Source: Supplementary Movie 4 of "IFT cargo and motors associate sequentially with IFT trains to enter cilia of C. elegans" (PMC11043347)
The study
The authors image single fluorescent proteins in the cilia of PHA/PHB chemosensory neurons in the tail of living, levamisole-sedated young adult C. elegans. They ask how motors and cargo of intraflagellar transport (IFT) get from the dendrite into the cilium. Two kinesin-2 motors, kinesin-II and OSM-3, drive IFT towards the ciliary tip; IFT dynein is carried that way as cargo.

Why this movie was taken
To examine entry when kinesin-II does not function. Both panels show kap-1 mutant worms (kinesin-II loss of function). Left: OSM-3::mCherry. Right: IFT dynein, XBX-1::eGFP. Both are shown in grey; bright signal is the labelled protein, over some background. Small-window illumination microscopy lights and bleaches only a 10-15 µm region, so fresh unbleached molecules can be seen entering it. Labels mark dendrites (below), cilia (above) and, in the left panel, the base; arrowheads in both panels sit at the level of the ciliary base. The clock, in the left panel, is min:sec and runs from 00:00 to 02:54. Most data in the study were acquired at 6.6 frames per second; this movie's rate is not stated. Scale bar 2 µm.

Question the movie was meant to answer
Without working kinesin-II, where do single OSM-3 and IFT dynein molecules appear, and how do they behave over time around the base and in the cilium?

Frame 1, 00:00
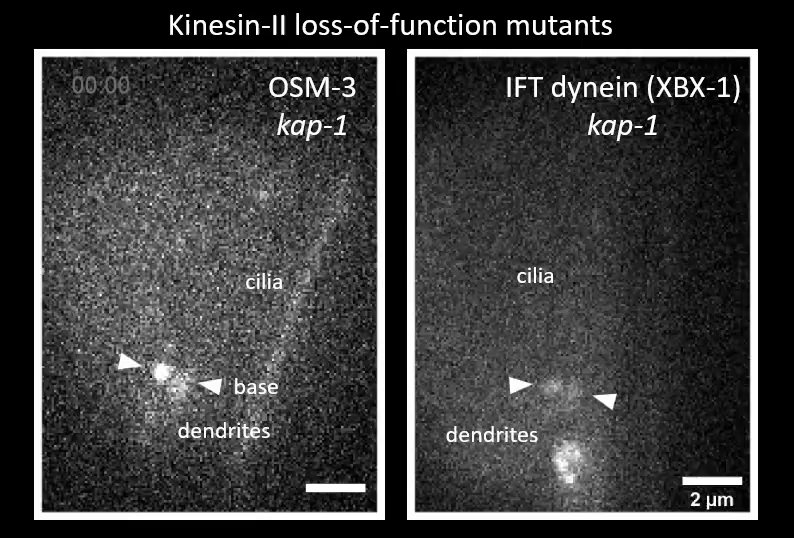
PHA and PHB are sensory neurons in the worm's tail, and each sends a dendrite that ends in a cilium, a microtubule-based antenna. Because cilia make no protein of their own, motors and cargo arrive through the dendrite, assemble into IFT trains at the base and must cross the crowded transition zone. In wild-type worms, earlier work shows that kinesin-II carries trains through this region and hands them to OSM-3, which runs on to the tip; IFT dynein rides out as cargo and then powers the return (PMC5331336). Loss of KAP-1 disables kinesin-II, so the movie asks whether and where OSM-3 and dynein still enter, with OSM-3 the remaining kinesin-2 for the outward trip.

At the start, OSM-3 is concentrated at the ciliary bases, strongly at one and weakly at its neighbour, probably the two adjacent cilia. One fainter OSM-3 spot lies almost 7 µm out, so this motor already reaches far into a cilium. IFT dynein is faint at both bases, and a brighter cluster lies 2.5-3 µm below in the dendrite. That is probably part of the dendritic supply: earlier work in these neurons found that IFT dynein travels along the dendrite by diffusion (PMC11970479). The bright base spot probably contains several molecules, and because bleaching limits what is visible, dark shafts do not prove empty cilia.

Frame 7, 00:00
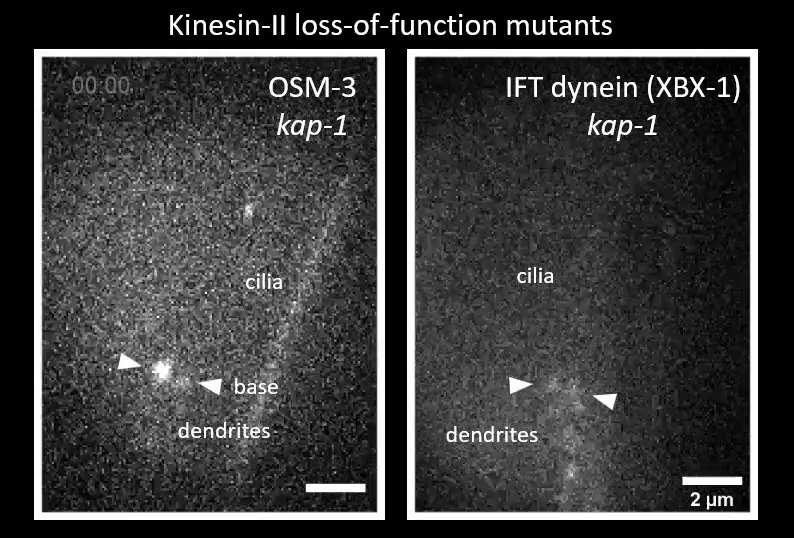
IFT proteins at the ciliary entrance are already behaving differently within this first second. OSM-3 stays concentrated at one base while the weaker pool at the neighbouring base fades. Without kinesin-II, OSM-3 may linger there before entering, but the interval is far too short to measure a dwell time.

Far out, the OSM-3 spot has moved about 0.6 µm toward the base, from almost 7 µm to just over 6 µm. This fits the start of a dynein-driven return, although one second is too short to exclude diffusion.

The dendritic dynein cluster shrinks to a faint, narrow streak, its brightest part slightly farther from the cilia, so it has not visibly moved in. Bleaching and diffusion out of the cluster would both thin it this way. A faint dynein spot flickers near 5.7 µm along the cilium, so dynein is probably present there too.

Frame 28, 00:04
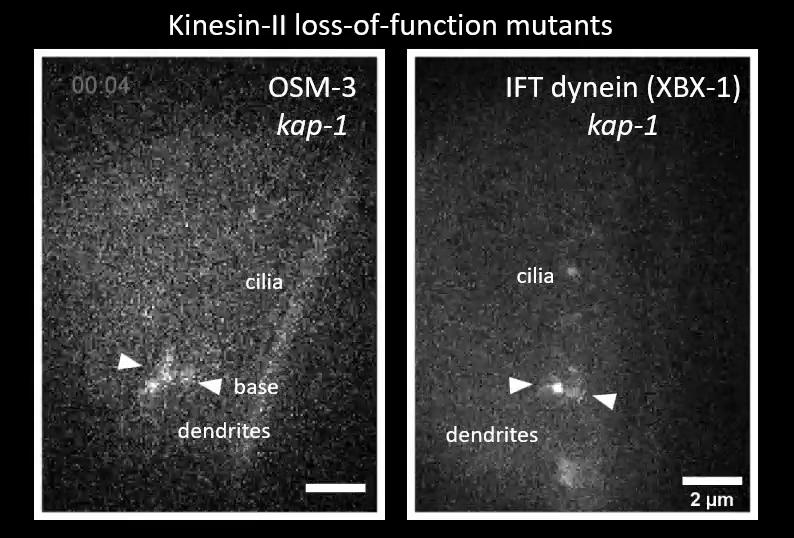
Fresh motor is arriving from the dendrites. As the OSM-3 pool at the base dims, probably by bleaching, a patch of OSM-3 appears almost 2 µm below it and spreads to within about 1 µm by 00:04. A bright dynein spot enters the dendrite and shifts about 1 µm toward the cilia. Diffusion is the likelier carrier for dynein, since earlier work in these dendrites found IFT dynein and kinesin-II moving by diffusion, not on motors (PMC11970479).

From about 00:03 a dynein spot holds at one base, as expected of a molecule docked on a waiting train. Another dynein spot, about 3.5 µm out, drifts outward by only about 0.4 µm in over a second. Dynein therefore reaches the cilium without kinesin-II, but its entry was not seen.

Inside the cilium, OSM-3 travels baseward: the first spot continues inward to about 4.6 µm, then a second drops from about 6.5 to 3.5 µm by 00:04, near 2 µm/s. This directed motion favours dynein-driven return over diffusion. At the base, one OSM-3 spot begins creeping outward, less than 0.5 µm so far. The neighbouring base's OSM-3 brightens again, so its earlier fading was probably fluctuation.

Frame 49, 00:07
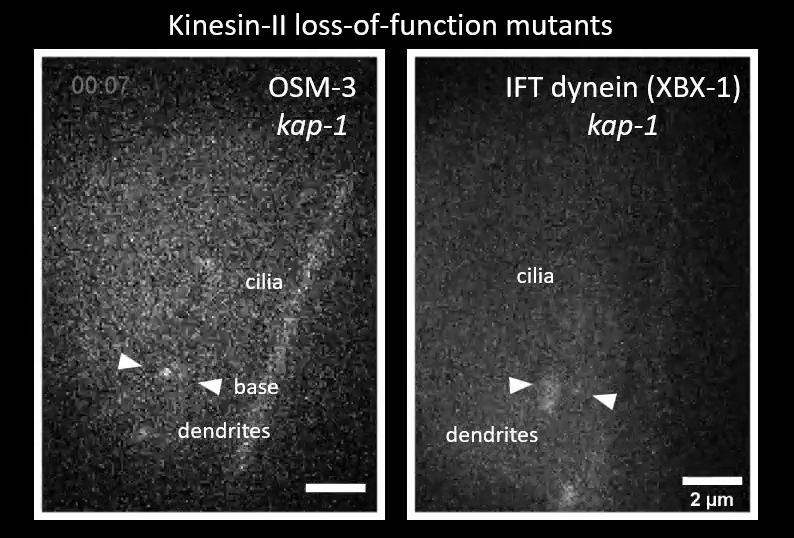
Without kinesin-II, OSM-3 leaves the base and heads outward on its own, and it can be followed doing so. The spot that had begun to creep covers the first micrometre at about 0.3 µm/s, then speeds up just past it to about 1 µm/s and is more than 4 µm out by 00:07. The slow stretch lies where the transition zone should be, so crowding there probably holds the motor back until it is clear. A second OSM-3 does the same in the neighbouring cilium, creeping from the base and reaching about 2 µm. Meanwhile the dendritic patch merges with the base pool, which tightens into a spot, as expected if new motors are captured there.

Dynein fades at one base while brightening at the other, where it sits for a few seconds. A dynein spot then appears about 1 µm beyond that base and advances to about 2 µm within a second. This looks like outward travel, although its docking and entry are not resolved. The stalled ciliary dynein turns and drops from about 4.1 to 3.3 µm, as if its own motor activity has switched on. By 00:07 these spots are lost together, through bleaching or perhaps a focus shift, leaving a diffuse patch at the first base.

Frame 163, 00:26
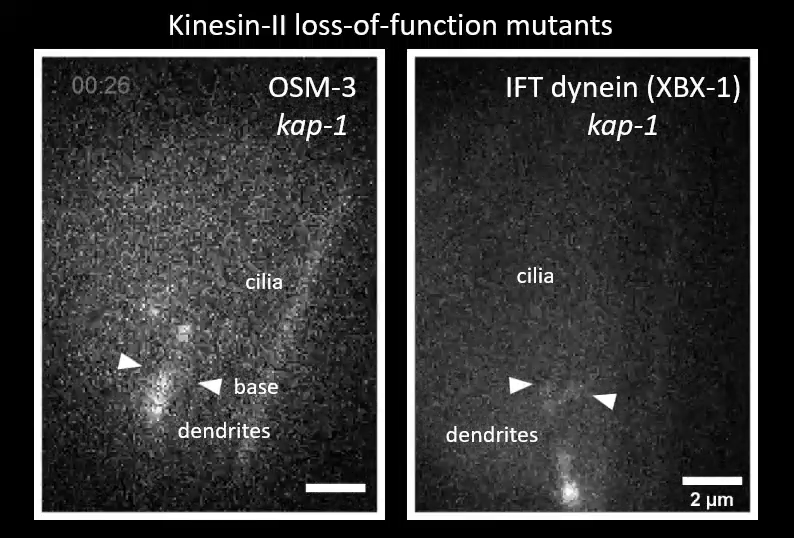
OSM-3 finishes its outward trip without kinesin-II, while one IFT dynein creeps into the entrance zone. The OSM-3 that left the base earlier reaches about 7 µm by 00:10, near where the visible cilia end, and at 00:18-00:20 another OSM-3 moves baseward from there at about 1.3 µm/s, consistent with dynein-driven return. A fainter OSM-3 also runs outward to about 4 µm by 00:12. The bases keep reloading: OSM-3 returns as a compact spot at one base from 00:20 and at its neighbour from 00:23, and by 00:26 a fresh patch stretches from the base about 1.3 µm into the dendrite. One OSM-3 spot lies about 1.5 µm out in a cilium.

Dynein holds at one base from about 00:11, then moves outward very slowly, under 0.1 µm/s, dimming as it goes, and speeds up to reach about 1.3 µm at 00:22 before it is lost. This fits dynein docked on a slowly entering train, since it cannot walk outward itself, although its carrier is not labelled here. A faint dynein signal also rises from about 3 to 5.5 µm between 00:08 and 00:12. Dynein repeatedly brightens in the dendrite as unbleached molecules enter the lit region.

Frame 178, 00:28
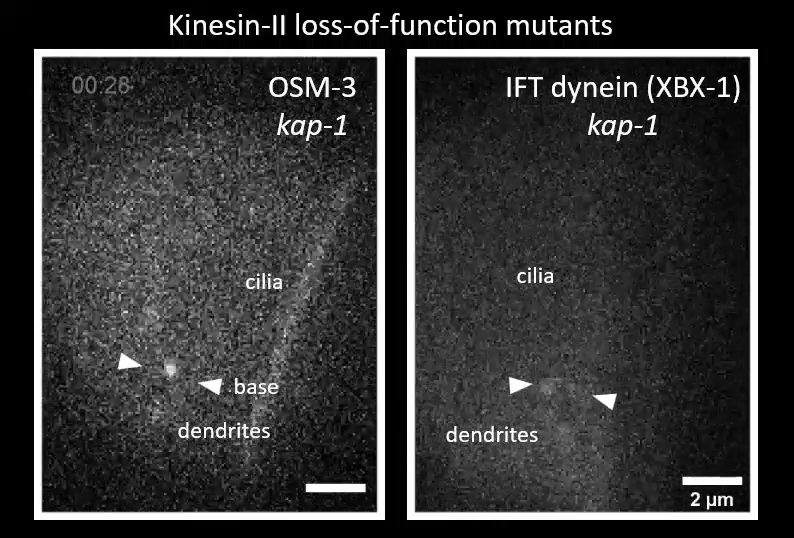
In this short interval the base captures both motors, but holds them only briefly. The OSM-3 patch does not simply advance: its brightest part moves between the base and the dendrite, then it leaves the base dark while weak signal remains about 1 µm down the dendrite. This back-and-forth favours diffusion near the base over steady transport. OSM-3 then reappears as a compact spot at the base and stays until 00:28, probably captured there. The ciliary OSM-3 spot seen at 00:26 fades nearly in place, so it does not show entry.

Dynein condenses into a sharp spot at one base, holds still for about a second, then fades with no spot visible farther out; bleaching or detachment is as likely as entry. Dendritic dynein stays about 3.5 µm down, then appears about 1.5 µm closer before dispersing. The base spot formed before that shift, so the dendritic spot was not its source. Nothing clearly crosses the transition zone here.

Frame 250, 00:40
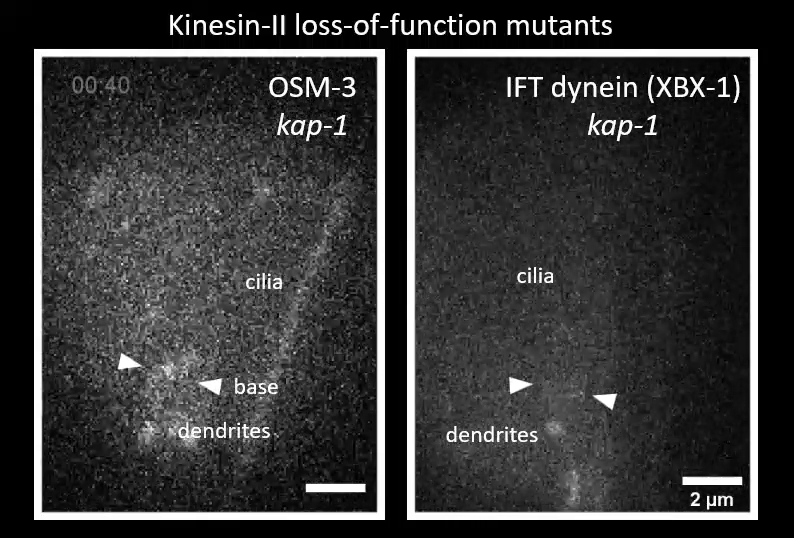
Without kinesin-II, OSM-3 again drives itself along a cilium, while dynein stays docked at the base for seconds. After a patch returns to the dendrite, an OSM-3 spot appears about 4 µm out at 00:34 and moves steadily to about 7 µm by 00:38, close to 0.8 µm/s. It or another then hovers between 6 and 7 µm through 00:40, as motors would if they reach the outer end and wait before returning. Its start lies beyond the transition zone, so this run does not show the crossing itself.

IFT dynein shows one distant spot, nearly 6 µm out at 00:32, and a much dimmer signal lingers just beyond it until about 00:38. At one base, a bright dynein spot docks at 00:34 and stays for over 5 s, creeping only about 0.2 µm outward; a faint trace then leads to just over 1 µm before it is lost, a possible entry. The other base is occupied only around 00:36. Dynein brightens repeatedly in the dendrite below, as fresh molecules diffuse into the lit region.

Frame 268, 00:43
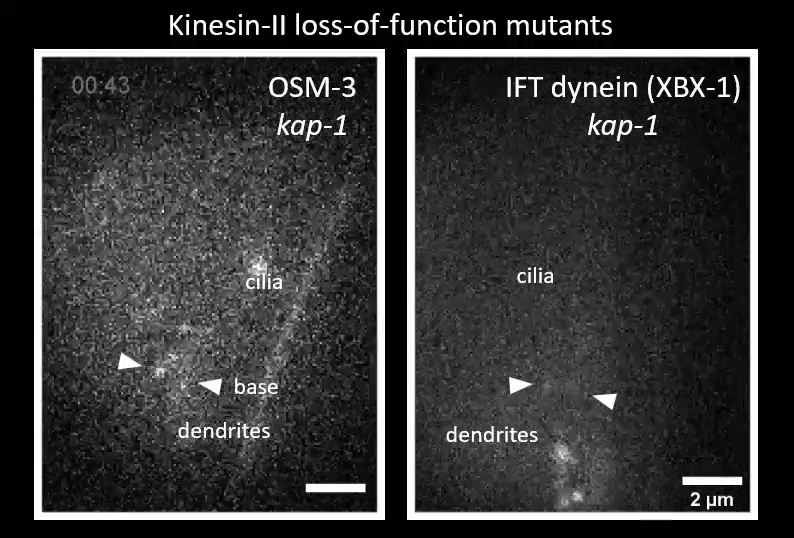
Without kinesin-II, OSM-3 lingers just past a base and then moves on, while dynein still arrives in the dendrite. Dendritic OSM-3 reaches the base as a streak at 00:41, then fades, fitting more delivery or exchange. At the neighbouring base an OSM-3 spot sits roughly 0.5 µm out for about two seconds, and by 00:43 a spot lies about 1 µm farther along. A pause within the crowded transition zone followed by self-driven travel would explain this, though the two spots may be different molecules.

The distant OSM-3 hovers between 6 and 7 µm until about 00:42 and then disappears, through bleaching or departure. A brighter OSM-3 spot at 00:43 lies about 1 µm to the side of both cilia, so it says nothing about traffic within them.

Dendritic dynein's leading part advances more than 1 µm, to roughly 2 µm below the base, while other dynein remains behind, as a diffusing pool would. Only faint dynein flickers at the bases, and none crosses convincingly here.

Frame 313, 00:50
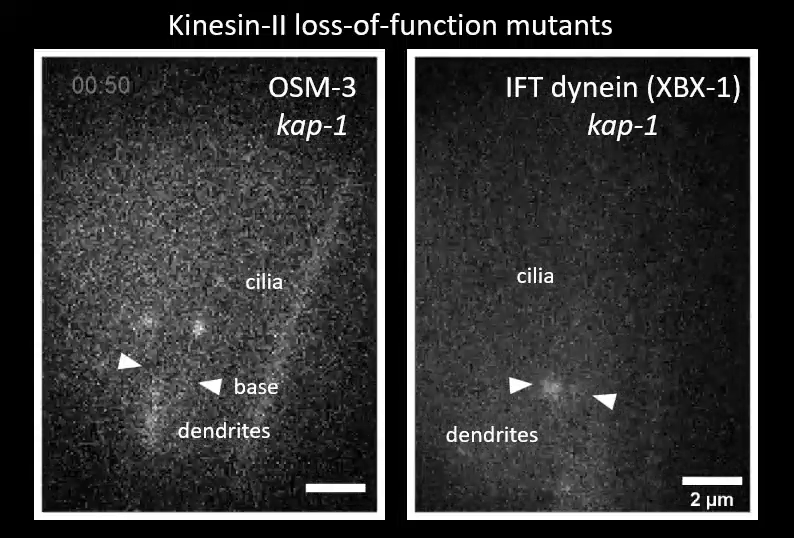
OSM-3 makes a clear outward run in these kinesin-II mutants. A spot hovers about 1.6 µm beyond one base until 00:44, is joined by another coming from the base, and then one steps steadily tipward to roughly 4.7 µm by 00:48, at about 1 µm/s. That steadiness favours self-driven OSM-3 over diffusion, and supports the pause-then-run reading I gave as tentative at 00:43.

Meanwhile OSM-3 docks brightly at the neighbouring base at 00:45. It stays there about 4 s, creeping outward at less than 0.2 µm/s, then picks up speed after 00:49 and is more than 1 µm out by 00:50. The signal is continuous, so this is docking followed by slow passage through the transition zone, not replacement by another molecule. A smaller OSM-3 spot at the first base is lost by 00:50, and fresh OSM-3 lies in one dendrite.

IFT dynein also travels outward without kinesin-II: a dim spot moves from about 1.4 to 3 µm between 00:48 and 00:50 at roughly 1.3 µm/s, too steady for diffusion and probably as cargo of OSM-3. Dynein also dims in the dendrite and collects at one base by 00:50.

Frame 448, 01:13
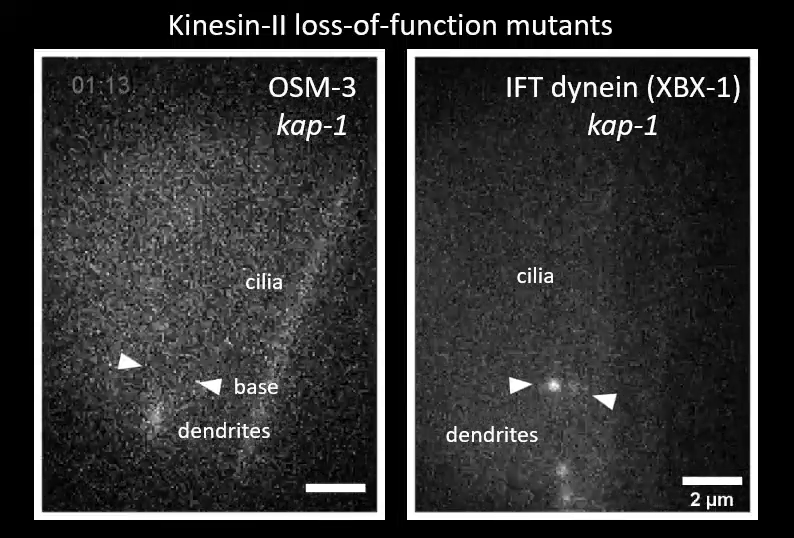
OSM-3 completes whole trips without kinesin-II, and dynein moves both ways inside the cilium. The OSM-3 that docked at 00:45 accelerates to about 1.5 µm/s just past the transition zone and reaches nearly 7 µm by 00:55. Dendritic OSM-3 refills the bases from 00:54, and at 01:00 another spot creeps from one base at about 0.3 µm/s, speeds up past 1 µm and reaches 5 µm by 01:05. In the neighbouring cilium a third runs from about 1.2 to 4.2 µm by 01:09. Slow through the first micrometre, then fast, is now a repeated pattern. By 01:13 the bases hold no OSM-3, with new motor below one.

A dynein spot moves baseward from about 5 to 4 µm at 00:51-00:52, at just under 1 µm/s, as a motor driving its own return. Another advances from about 3.6 to 5.5 µm at 01:04-01:06, and a fainter one creeps from a base at 01:05 and runs on to about 6.5 µm by 01:12, so dynein does get through. One base is occupied for about 3 s from 00:57, and both bases hold spots at 01:01. Bright dendritic dynein at 00:58 probably feeds these by diffusion. By 01:13 dynein is again bright at one base.

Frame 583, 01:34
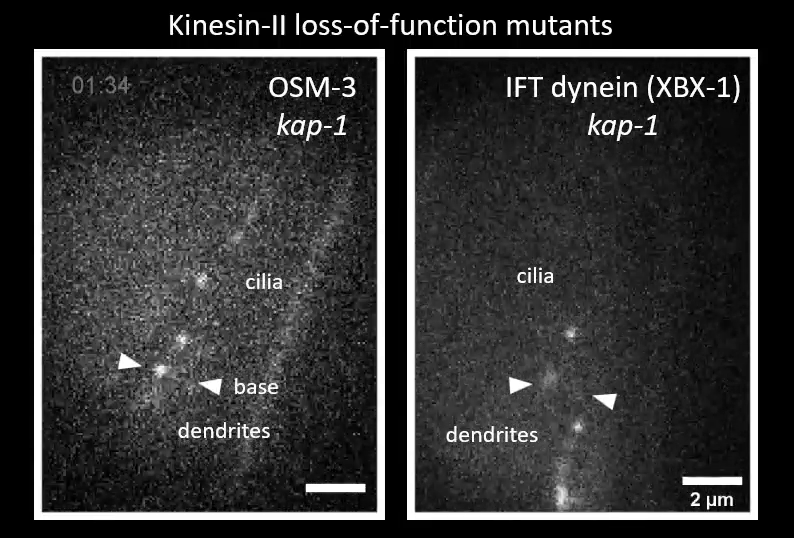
Without kinesin-II, both motors now cross repeatedly, and one cilium carries OSM-3 in both directions at once. The dendritic OSM-3 patch reaches one base by 01:16 and concentrates there from 01:20. One molecule creeps out from 01:24, runs at about 1 µm/s, reaches 7 µm by 01:32 and is followed by a spot heading back at about 1.2 µm/s. A second docks at 01:28, creeps for about 4 s and then runs outward; a third leaves at 01:33. So of the string at 01:34, the spots about 1.2 and 3.3 µm out are outbound, while the one near 5 µm is returning.

Dynein makes its own clear trips. A spot runs from 1 to 2.4 µm at 01:13-01:14, and from 01:20 another leaves a base and advances to nearly 5 µm by 01:24 at 1.2-1.6 µm/s, outbound as cargo, most likely of OSM-3. A different dynein heads baseward at 01:20-01:22. Near 01:28 a dynein comes in from about 2.5 µm, stops about 0.9 µm beyond the base for over 2 s, and at 01:34 a spot just beyond that place starts outward. If it is the same molecule, dynein that nearly left has been picked up again. Dendritic dynein keeps returning, and the bases keep capturing it.

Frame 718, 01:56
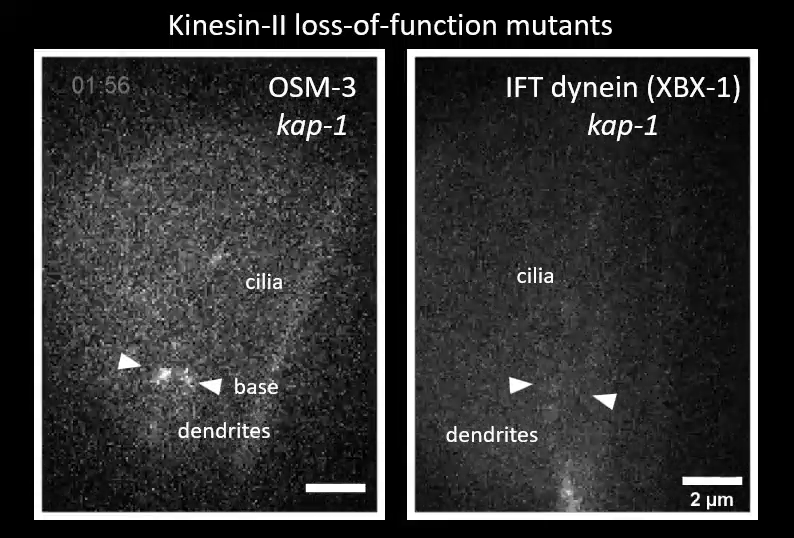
Without kinesin-II, both motors keep passing from base to cilium, dynein more faintly. The outbound OSM-3 seen at 01:34 reaches about 5 µm by 01:36 and is lost. OSM-3 then refills that base until about 01:43. A faint molecule leaves it near 01:41 and passes 5 µm at 01:46, and another docks at 01:50, creeps through the first micrometre at about 0.2 µm/s, then runs to about 4.5 µm by 01:56, where it is the weak spot still visible as both bases reload. Bright OSM-3 over 1 µm to the side of the base around 01:38 lies outside these two cilia; the worm has not shifted, so it is a separate source of signal.

The dynein spot just past the base at 01:34 is not a stalled molecule: it runs outward to nearly 4 µm by 01:36 at about 1.1 µm/s, and then disappears. A second dynein docks at that base at 01:35 and, now faint, creeps about 0.6 µm outward by 01:43, while faint streaks farther out move toward the tip until about 01:47. Dynein then comes within about 1 µm of a base at 01:49 and the bases go nearly dark. With dendritic dynein still abundant, docking appears to depend on chance arrival at a site ready to receive it.

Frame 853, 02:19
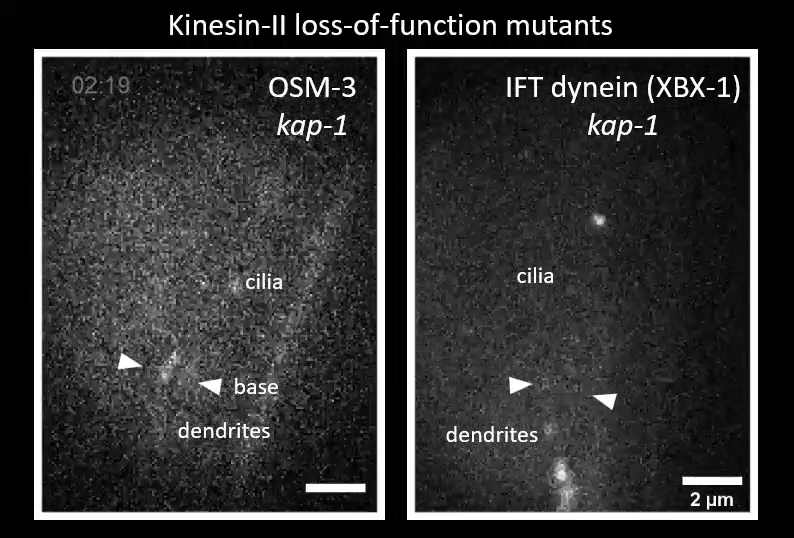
OSM-3 goes through another round of entry without kinesin-II, and dynein is seen both returning and paused far out. In one cilium OSM-3 creeps from the base and runs to about 4 µm by 02:02. The bases refill, and OSM-3 sits at one from 02:04 to 02:09, shifting outward by less than half a micrometre. Another OSM-3 leaves the neighbouring base at 02:09, stops about 4.2 µm out for a second and a half near 02:12, then continues to almost 7 µm by 02:16. A pause followed by renewed motion in the same direction suggests a temporary obstacle or a change of train. A bright spot that switches on at 02:15 lies over half a micrometre beside the cilia and does not move, so it is probably not ciliary OSM-3.

Dendritic dynein reaches the bases and docks, at one from 02:06 and at the other from 02:07, each for about 3 s or more, so failure to reach the base is not general. A faint dynein meanwhile comes in from about 4 µm to the base between 02:08 and 02:11. Both bases are nearly empty by 02:15. From 02:15 a dynein spot lies 5.6 µm out and drifts to about 6 µm by 02:19, at only 0.1 µm/s, so it is nearly paused and its entry was not seen.

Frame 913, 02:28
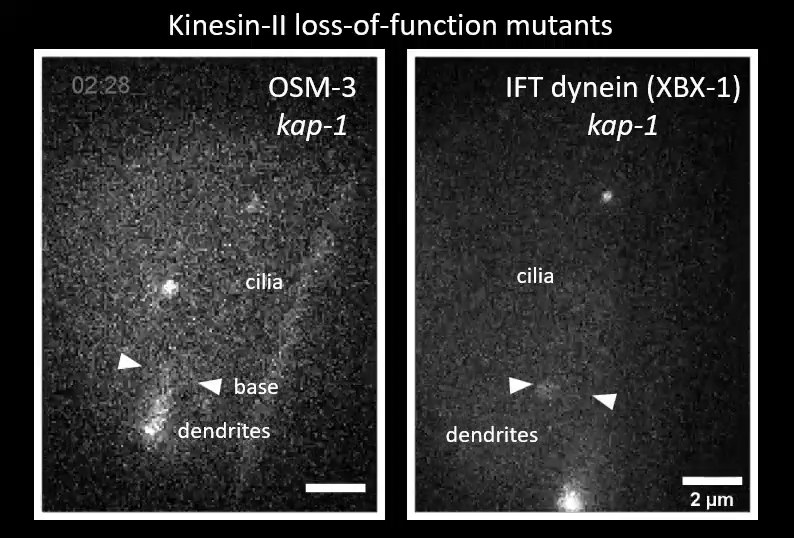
Without kinesin-II, several OSM-3 motors enter in quick succession while a dynein drives itself home. One OSM-3 that left the base near 02:17 reaches 4.5 µm by 02:19. Another creeps out from 02:18, runs at about 1.4 µm/s and reaches 7 µm by 02:24; one in the neighbouring cilium covers 1 to 4.4 µm by 02:24, and a fourth leaves the base at 02:24 and reaches 4 µm by 02:27. The base has then nearly cleared, and by 02:28 a new OSM-3 patch fills the dendrite 1-2 µm below it. The base therefore releases motors one after another instead of emptying at once. Two bright OSM-3 signals lie beside the cilia, not in them: a stationary one that blinks on and off until 02:26, and another on the opposite side at 02:28.

The distant dynein leaves its resting place at 02:19 and moves baseward from about 6 to 2.6 µm in 3 s at 1.2 µm/s, slowing to about 0.6 µm/s and ending near 1.6 µm. That is the behaviour of dynein powering its own return, slowed as it nears the transition zone as reported in wild type (PMC5331336). A different dynein advances briefly from 1.9 to 2.8 µm at 02:27, and another lies almost 7 µm out at 02:28. Dendritic dynein rebuilds while the bases stay faint.

